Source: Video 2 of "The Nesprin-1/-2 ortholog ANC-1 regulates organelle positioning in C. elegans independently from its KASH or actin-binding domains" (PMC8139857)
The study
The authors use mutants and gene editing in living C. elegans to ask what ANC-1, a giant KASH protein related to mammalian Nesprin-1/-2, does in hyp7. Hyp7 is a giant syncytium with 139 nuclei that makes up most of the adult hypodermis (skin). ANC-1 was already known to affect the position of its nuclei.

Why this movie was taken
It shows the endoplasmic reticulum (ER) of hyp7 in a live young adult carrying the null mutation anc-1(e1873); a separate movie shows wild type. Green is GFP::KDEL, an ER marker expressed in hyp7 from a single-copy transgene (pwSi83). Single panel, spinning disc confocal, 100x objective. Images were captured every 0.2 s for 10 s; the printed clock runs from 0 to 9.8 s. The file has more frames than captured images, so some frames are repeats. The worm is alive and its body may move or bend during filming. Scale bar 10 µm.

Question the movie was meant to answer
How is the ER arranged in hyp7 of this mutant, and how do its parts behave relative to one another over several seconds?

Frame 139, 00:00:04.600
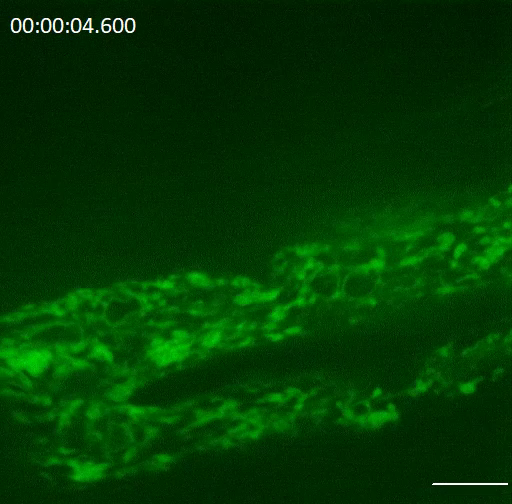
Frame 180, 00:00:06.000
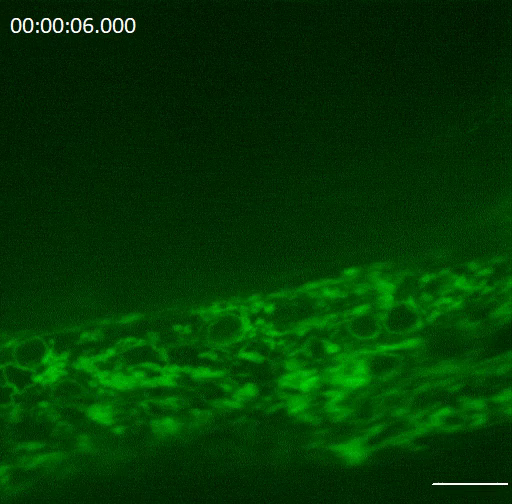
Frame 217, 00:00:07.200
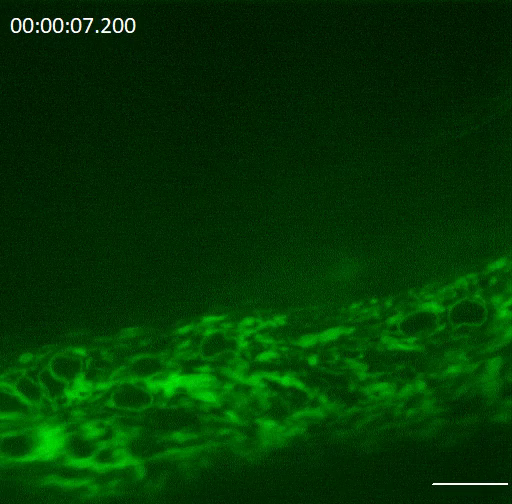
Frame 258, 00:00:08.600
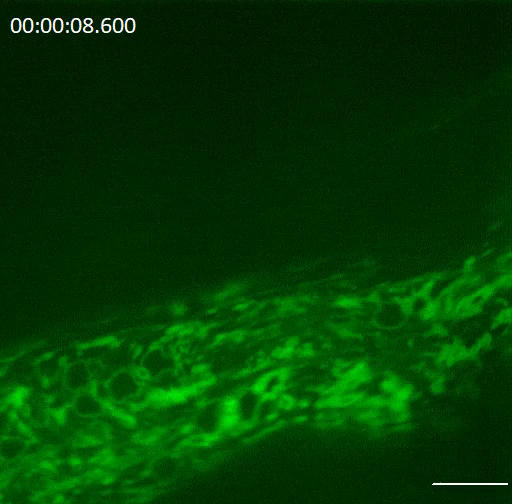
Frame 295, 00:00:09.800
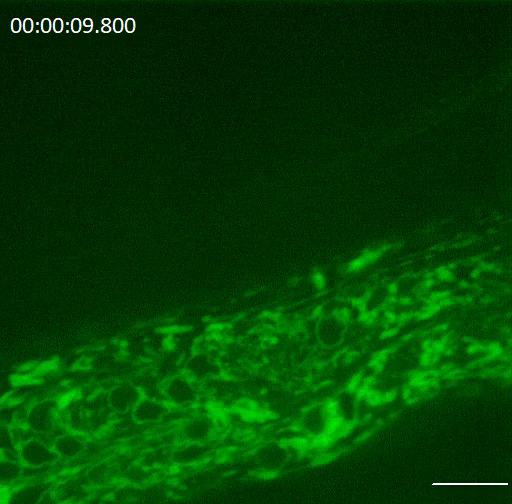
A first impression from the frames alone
Clustered nuclei surround a star-shaped ER focus that persists through the shear. Frames: from about 5.8 to 8.0 s a dense, spiky ER mass sits at the junction of several nuclear rims and sends short arms between them. It keeps its place among the same neighbouring rims while other ER, including the dense ER by the oval nucleus, slides past. By 8.4 s a star can no longer be recognised; a rod of ER lies between nuclei nearby. Inference: the cluster may be a cohesive unit with an ER-rich core, perhaps gathered on a microtubule focus or held by ER-envelope continuity, instead of nuclei that merely drifted together. The notes report the cluster but not its core.

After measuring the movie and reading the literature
ER clump carried beside nuclei, not a core
In one movie of worm skin lacking ANC-1, a spiky clump of endoplasmic reticulum travels beside two nuclei for about two seconds, but it holds to them no more firmly than much other neighbouring cytoplasm does, and most neighbouring nuclei share no such clump.

The cause proposed by the first reader cannot be tested here: there is no microtubule label, no z-stack and no perturbation. The two tests that could be run, cohesion and enrichment, did not support a core.

Hyp7 without ANC-1 behaves like loosely held cytoplasm. As the worm bends, strips of ER and nuclei slide past one another. One spiky ER mass lies beside two nuclei. It is real: present in 12 of 12 distinct images from 5.8 to 8.0 s, with a core 1.6-2 times the local median. From 6.0 to 8.0 s it stays within about 1.2 um of its place beside one nucleus and 1.6 um beside the other, while a round nucleus below moves about 8.6 um past it. So one neighbour is lost and two are kept. The later rod is probably the same object.

Is that cohesion unusual? Over those two seconds, 39% and 43% of patch pairs with the same offset elsewhere held together at least as well. Over a shorter window the share is 13-33% depending on settings, so slight extra coherence with one nucleus is possible. By 8.4 s the mass has moved 3.2 um from that nucleus, more than most matched pairs. The flow map puts star and nuclei in one slow strip. The same tracker sees far smaller shifts in wild type, 1.4-3.0 px against 8.5-13.6 px, so it can detect a tethered ER.

Do clusters usually have a core? In three frames of this animal, 6 of 21 adjacent nuclear pairs share a large ER lump, against 28-40% of random pairs. That is no enrichment, though the frames are not independent. A second lump stays within 0.5 um of one nucleus over 30 um of travel, body motion included, but its other neighbour shifts. An ER lump may be attached to a nucleus without binding a group.

In the paper's microtubule movie, packed nuclei lie where microtubules are sparse, and I see no aster; my intensity measure was inconclusive.

The paper already reports clustered nuclei, ER aggregates and bulk flow of ER along with nuclei. What is left is a description of one lump in one animal. Passive carriage is the best reading, and an inference.

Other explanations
1. ER-envelope continuity ties the lump to one or two nuclei (about 35%, compatible with the best explanation). For: general biology; arms seem to reach the N1 and N2 rims; the second lump is rigid with one nucleus. Against: star and N1 separate by 24 px after 7.6 s. One plane cannot separate contact from continuity.
2. A microtubule focus gathers ER and nuclei (about 4%). No microtubule label in this movie. In Video 10 (1 animal) packed nuclei lie in a microtubule-poor channel and I see no aster among them. Median signal between nuclei equals elsewhere (43-52 versus 46-55), but the 95th percentile is slightly higher (114-139 versus 96-112); those regions include a longitudinal bundle. Inconclusive.
3. Overlap of ER at different depths makes the star shape (about 15%). The focal plane changes, with nuclei coming into focus in frames 165-195; the lasting shape argues against chance overlap. No z-stack.
4. Compression or display artefact (below 2%): present in 12 of 12 distinct images.

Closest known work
Nearest, PMC8139857 (opened, source): same movie and genotype; reports nuclear clusters, ER aggregates and their co-flow with nuclei. What is left as new is only the description of one lump beside two nuclei in one animal.
PMC8139855 (opened, eLife Insight): clustered nuclei and fragmented ER; no ER core.
Abstract openings only: PMC9840208 (Nesprin-1 recruits microtubule proteins to muscle nuclei), PMC6775114 (nesprin and kinesin at junctions of concatenated myotube nuclei), PMC9750024 (msp-300 alleles cluster muscle nuclei), PMC6713755 (ER gathered on astral microtubules, in dividing cells). These concern related parts, in other systems; none as seen describes an ER core in clustered nuclei.

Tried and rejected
Unmatched null: star-N1 and star-N2 at the 12th-16th percentile, inflated by the fast shear zone, so replaced by offset-matched pairs. The matched result for star-N1 over 1.2 s depends on settings (28% or 13%). The 6.0-8.0 s N1 null has only 18 pairs. Lump count: nuclei were located by eye, and some shared lumps touch from outside the pair; the star itself counts as a hit in frame 207 only. Microtubule intensity: inconclusive, and Video 9 gave no multi-nuclear gap. Literature searches found no ER core in nuclear clusters.

